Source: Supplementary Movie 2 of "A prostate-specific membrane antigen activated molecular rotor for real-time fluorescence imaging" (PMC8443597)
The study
The authors make small fluorescent probes that bind prostate-specific membrane antigen (PSMA), a cell-surface protein, and are designed to light up when binding stops the dye from twisting. They use one, ODAP-490, to follow PSMA binding and uptake in living prostate cancer cells.

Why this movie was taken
It is one of the inhibitor experiments that accompany a movie of cells given the probe alone. Living human LNCaP cells, which express high PSMA, were pretreated with an inhibitor for 30 min, then given medium with 10 µM ODAP-490 without washing. Which inhibitor is unsure: the main text implies ZJ-43 (100 µM, competes for PSMA binding), while the supplementary file list says chlorpromazine (10 µM, targets clathrin-dependent endocytosis). Red is ODAP-490; blue is Hoechst 33342 in nuclei. Single panel, confocal, 37 °C, one frame every 3 min for 2 h, starting as soon as the probe was added; the clock is printed. No scale bar in the frames.

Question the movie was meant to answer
With the inhibitor present, how much red probe signal is there on or in the cells, where is it, and does it change over 2 h?

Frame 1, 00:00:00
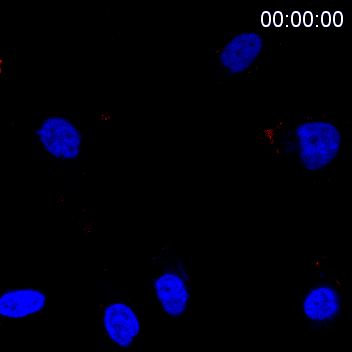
These LNCaP prostate cancer cells carry PSMA, a dimeric peptidase whose active site faces the medium. From other work, PSMA is known to enter cells through clathrin-coated pits, by way of a motif in its short cytoplasmic tail, and to pass into endosomes. ODAP-490 should stay dim while its dye twists freely and brighten when PSMA holds it, so unwashed probe can report binding as it happens. The uncertain inhibitor matters: ZJ-43 would occupy the binding site and keep the surface dim, whereas chlorpromazine should allow surface binding but hinder delivery to endosomes.

At the start, the cells hold very little activated probe. Seven Hoechst-stained nuclei are intact and in interphase, while ODAP-490 appears only as sparse puncta, many in broken arcs set out from the nuclei, probably along the plasma membrane, which is not itself labelled. One cell has a denser patch at the far end of its cytoplasm, perhaps a folded or protruding edge where more membrane lies in the optical section. The space between nucleus and edge is nearly free of probe, and the medium is dark, as expected for unbound rotor. This pattern suggests slight early surface binding without evident uptake, but so soon after probe addition it cannot separate inhibition from too little time.

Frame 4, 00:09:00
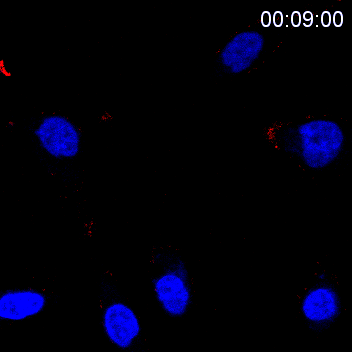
The cells are binding a first, small amount of ODAP-490, and it sits at their margins. The area carrying activated probe nearly doubles over nine minutes, rising in every frame, with gains on the upper cell, the left-hand cell and the cell with the dense patch. Individual spots still come and go, but the total does not, so this is early binding and not only flicker. The patch stays in place, and no cluster builds up beside a nucleus, as might be expected if loaded endosomes were gathering there.

At 10 µM, a tight-binding ligand should fill accessible PSMA within minutes. In the companion movie of cells given probe alone, nearly whole outlines are lit by 3 min, whereas these stay dotted. So faint a rim fits a blocked active site, as with ZJ-43, somewhat better than chlorpromazine, which should spare surface binding. Lower detector gain or display brightness in this movie could also explain it.

A strongly fluorescent band at the field's edge lengthens inward over the same nine minutes. It may be a neighbouring cell's margin advancing into view or taking up more probe; without a visible nucleus, dead-cell material is also possible.

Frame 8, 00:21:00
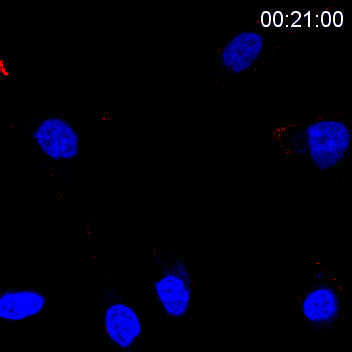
The cells are losing part of their early ODAP-490 signal: after peaking at about 9 min, the area carrying activated probe falls by roughly a third by 21 min, though probe remains in the medium. The largest share of the loss is on the left-hand cell, whose far puncta thin by about half, and no cluster forms beside a nucleus. Slow binding or slow rotor activation should have produced a continuing rise, so delay becomes a weaker explanation. The loss itself could be probe leaving PSMA, membrane moving out of the optical section, or bleaching; the movie does not separate these. A mostly blocked PSMA site, as with ZJ-43, still fits, though low detector gain or little accessible PSMA could also keep the rims dim.

The cell with the dense patch is creeping or shifting its body away from that end. Its nucleus and patch move together by about a sixth of a nuclear length, while the patch opens into a thin wedge around the cell's tip. That supports probe held at the plasma membrane, probably a trailing or folded edge, rather than endosomes heading inward.

The bright band at the field's edge fluctuates without further extension, so its earlier lengthening was not sustained advance or uptake.

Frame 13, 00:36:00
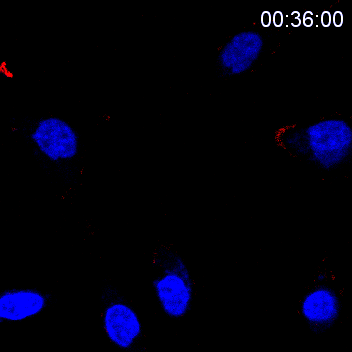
The LNCaP cells still hold almost no activated ODAP-490 after 36 minutes, and what they do hold remains peripheral. In the lower-middle cell, puncta line the outer limit of a faint Hoechst haze, probably cytoplasmic or out-of-focus dye, with little probe between them and the nucleus. That supports a plasma-membrane position, although endosomes just beneath it could look the same. Individual puncta still come and go without a general rise.

The cell with the bright end shows the only localized change: its wedge fluctuates, then gathers into a denser, rounded cap. The cap stays at the cell's tip rather than moving toward the nucleus, so membrane folding or a small focus change explains it better than endosomal delivery. The earlier opening of the patch therefore looks reversible, and is weak evidence for sustained creeping.

With so little probe bound, missing internal clusters cannot show that endocytosis itself is blocked. The dim surface remains the stronger clue, favouring competition at PSMA's binding site.

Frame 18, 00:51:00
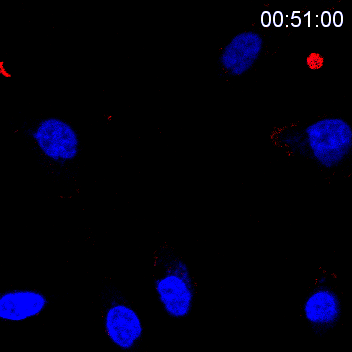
The attached LNCaP cells still bind almost no activated ODAP-490 at 51 minutes: their margins stay sparsely dotted and no dense cluster builds beside a nucleus. The cap on the brighter cell loses over a third of its probe-positive area and spreads back along both sides of the tip, which edges slightly outward. Probe moving inward in endosomes would not do this, so a shifting membrane edge remains likelier.

A rounded, strongly fluorescent body less than half a nucleus long enters the optical section at 48 minutes, then travels about one nuclear length in three minutes. Movement that fast, with no Hoechst-bright nucleus, suggests a loose cell fragment or apoptotic body carried by the medium, not something these cells made. Signal fills its interior, so its membrane is probably leaky, and the rotor may brighten in crowded protein or lipid without PSMA. Being close to saturation, it shows only that very bright probe is recorded. The medium is displayed as fully black, so weaker probe on the rims could still fall below what is shown, and low gain remains possible. The similarly bright edge band may also be dead-cell material.

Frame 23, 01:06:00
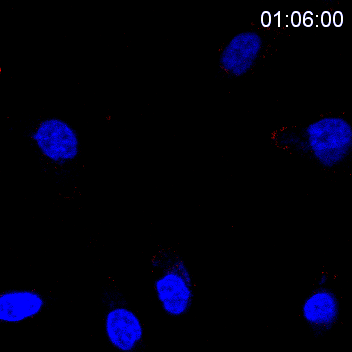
The LNCaP cells hold no more ODAP-490 in total at 66 minutes, but where they hold it is beginning to change. Around the upper cell's nucleus, puncta at one pole and along the opposite side cover about twice the area they did between 36 and 51 minutes, and they persist across the interval's frames. Its membrane may lie close to the nucleus there, so this could be fuller surface binding or probe just inside. The brighter cell keeps a U-shaped rim of puncta around its tip, with little probe between it and the nucleus, but the rim continues to thin.

In the lower-middle cell, a few puncta now lie over the Hoechst haze beside its nucleus, more by 63 to 66 minutes than before. They could be early endosomes, or upper membrane cut by the optical section, and they form no dense cluster. A rim that thins while juxtanuclear puncta appear is what slow uptake of a small surface pool would look like, although membrane movement could also thin the rim.

The round body is gone by 54 minutes, supporting loose material. The edge band shrinks to a speck, probably by leaving the field or focus, so it says little about probe release.

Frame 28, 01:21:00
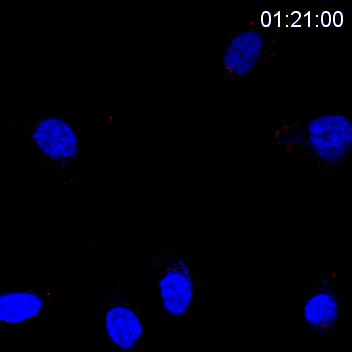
The LNCaP cells remain sparsely marked by activated ODAP-490 at 81 minutes, but several now give better evidence of slight uptake. In the lower-middle cell, puncta beside the nucleus recur through the interval and form a loose group at the nuclear pole facing most of the cytoplasm, while other puncta still mark the cell's far margin. The left-hand cell gains a similar small group beside its nucleus, where there was little before, and the upper cell's puncta next to its nucleus remain fuller. Endosomes often collect in such a juxtanuclear region, so PSMA-bound probe may be getting in. Membrane lying over the nucleus could look similar in one optical section, but recurrence in separate cells makes that less likely.

The total changes little, so this is a small redistribution toward nuclei and not a large gain. The brighter cell keeps its fluctuating, thinner U-shaped rim, with little probe between tip and nucleus.

Incomplete competition by ZJ-43 could leave a few PSMA sites free to bind and internalize probe. Leaky endocytic block by chlorpromazine could also admit some, but would not readily explain the dim surfaces.

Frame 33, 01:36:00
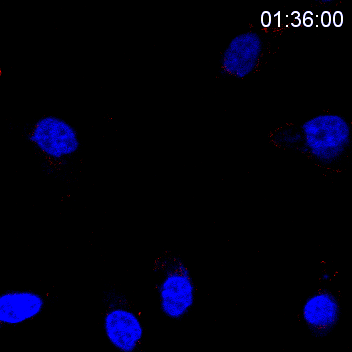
The LNCaP cells are slowly gaining ODAP-490 beside their nuclei: by 96 minutes the total probe-positive area is up by about a quarter since 81 minutes, and the area close to the nuclei by about half. The left-hand and lower-middle cells keep their juxtanuclear groups, and the cell beside the lower-middle one begins to show one. The groups are loose and the amounts small, but their repeated growth in separate cells favours a trickle of uptake over flicker.

The brighter cell is now creeping toward its tip. Tip and nucleus advance together by about a tenth of a nuclear length, while neighbouring nuclei do not share this shift. The tip is therefore probably a leading edge for now, which weakens my earlier trailing-edge reading. Its puncta thin to a single curved line, about half the area of the rim at 81 minutes, and a second line follows the margin beyond the nucleus. The cytoplasm between stays nearly empty, as expected for sparse probe at or just beneath the plasma membrane.

Puncta thicken modestly beyond the upper cell, where a sliver of Hoechst appears at the field's edge; a neighbour's margin may contribute.

The surfaces stay dim, which still favours mostly blocked PSMA sites, though it cannot identify the inhibitor.

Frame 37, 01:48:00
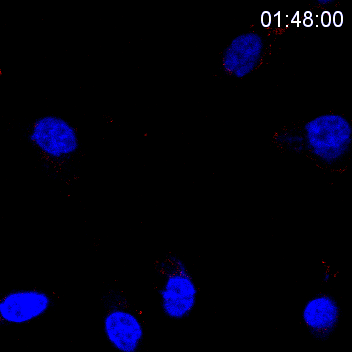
The LNCaP cells add only a little ODAP-490 between 96 and 108 minutes, with the probe-positive area up by roughly an eighth, and they remain motile. The lower-left cell creeps inward from the field's edge, its nucleus advancing steadily by about an eighth of its length. A few puncta ahead of it keep roughly the same spacing, so they probably ride with the cell body as sparse surface or near-surface probe. Continued movement argues against general cell failure as the reason for the dim signal.

The brighter cell's tip and nucleus have drifted back slightly, so I would no longer call that tip a leading edge; the earlier advance may have been a small oscillation. Near the upper cell, the Hoechst sliver at the field's edge enlarges slightly, supporting a neighbour's contribution to the puncta there.

The lower-middle and left-hand cells keep their juxtanuclear groups, at or slightly above their size at 96 minutes, and the cell beside the lower-middle one shows a few puncta over its own cytoplasmic haze. Their persistence fits a small, retained internal pool, probably in endosomes, but growth within these twelve minutes is close to the frame-to-frame variation.

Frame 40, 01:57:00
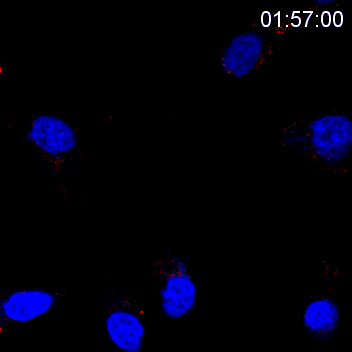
After nearly two hours, the LNCaP cells show their clearest gain in ODAP-490, and most of it lies beside nuclei. The probe-positive area rises by almost a third from 108 to 117 minutes, while the area close to the nuclei rises by about half and stays up at 111, 114 and 117 minutes. Groups are fuller in the lower-middle cell, its neighbour, the left-hand cell and the upper cell. Hoechst haze in the same places does not brighten with them, so they are not leakage from the nuclear dye. A slow flow of PSMA-bound probe into juxtanuclear endosomes fits best; overlying membrane remains possible, especially in the upper cell, whose edge may lie close to its nucleus.

The cells keep moving independently. The lower-left cell creeps farther inward, with puncta still just ahead of its nucleus. The brighter cell draws its tip back about twice as far as its nucleus shifts in the same direction, so the tip is retracting for now; its curved rim of puncta travels with it, as membrane-associated probe would.

Living, motile cells with persistently dim surfaces still favour competition at PSMA's binding site, but uptake is reduced and not abolished, and this movie alone cannot identify the inhibitor.

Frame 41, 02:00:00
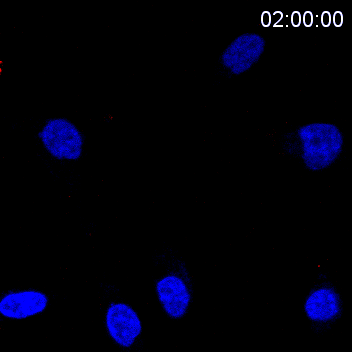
The LNCaP cells appear to lose nearly all activated ODAP-490 between 117 and 120 minutes, but this is not believable as probe release. The rims, the juxtanuclear groups and the brighter cell's curved line vanish together. Surface and internalized probe should not unbind in step within three minutes, least of all in unwashed medium.

The nuclei, still intact and in interphase, also jump in different directions, several by about a quarter of their length. Every nucleus returns to its place and shape at 0 minutes, apart from one small shift common to all. The lower-left one returns toward the field's edge, reversing its slow creep, the upper neighbour's sliver is gone, and the bright edge material again forms the two short pieces it formed at the start. Living cells cannot undo two hours of independent movement in three minutes. This is therefore most likely an image from the start of the experiment placed last, perhaps taken before much probe had reached the cells; it holds even less signal than the 0-minute frame.

I would therefore end the record at 117 minutes: sparse surface signal, with slow juxtanuclear accumulation during the second hour. This frame neither weakens that suggested uptake nor identifies the inhibitor.

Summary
PSMA on LNCaP cells binds ligands at its outward-facing active site and, from other work, enters through clathrin-coated pits and accumulates in endosomes (PMC3686812). ODAP-490 should brighten when PSMA restrains its rotor. Here, inhibitor-treated cells held little activated probe, but its amount and place changed. Puncta at presumed cell margins nearly doubled in area by 9 min, then fell back by 21–30 min. One cell's tip patch became a cap by 36 min and then thinned to a sparse rim. From about an hour, puncta gathered beside nuclei in the lower-middle, left-hand and upper cells, and later in the lower-middle cell's neighbour. Juxtanuclear probe-positive area rose about five- to sixfold between 36 and 117 min, while the area farther out fell by about half. The cells stayed attached, with interphase nuclei that moved independently.

The 120-min frame is excluded. Its nuclei and edge material match the 0-min frame, apart from a small common offset, so it is probably a misplaced early image and not a late loss of signal.

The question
The cells show little ODAP-490 signal. It starts at or near their margins, and by 117 min more than half lies beside nuclei. Total area changes little until about 80 min, then nearly doubles by 117 min. Inward redistribution suggests slow, reduced uptake, though without a membrane or endosome marker it cannot be proved.

In the probe-alone movie, cell outlines are nearly continuous by 3 min and dense juxtanuclear signal builds from about 36 min onward, so both surface and inner signal are far weaker here. The size of that difference is uncertain: medium haze is visible in both companion movies but black here, so acquisition or display settings may differ.

The movie listed as ZJ-43 also starts with sparse margins, yet builds clear juxtanuclear signal from about 36–51 min. That is more probe than here, where the list names chlorpromazine. Dim surfaces favour competition at PSMA, as ZJ-43 should give, and chlorpromazine should leave surface binding largely intact. The labels could be exchanged, chlorpromazine could reduce surface PSMA or probe signal some other way, or the settings could mislead. The movies cannot decide.

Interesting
1. Juxtanuclear puncta build up in several cells from about 60 to 117 min as peripheral puncta thin, so probe that escaped inhibition may be reaching endosomes. Confidence is high in the redistribution and moderate in uptake, since overlying membrane could contribute. Z-stacks with membrane and endosome markers, plus an inhibitor dose series, would test this.

2. One cell concentrates probe at its tip. The cap at 36 min is far sparser by 108 min, while puncta mark the margin beyond the nucleus. Local PSMA enrichment, folded membrane, uptake from the tip or a focus change could explain this; I am confident of the pattern, not the cause. A non-competing PSMA antibody, imaged with a general membrane dye, would separate enrichment from folding.

3. A loose round body at 48–51 min and the edge material shine much more than the cells. Dead-cell protein or lipid may restrain the rotor without PSMA. Confidence is moderate that the body is debris, low for the mechanism. Death markers and probe-treated PSMA-negative dead cells would test it.

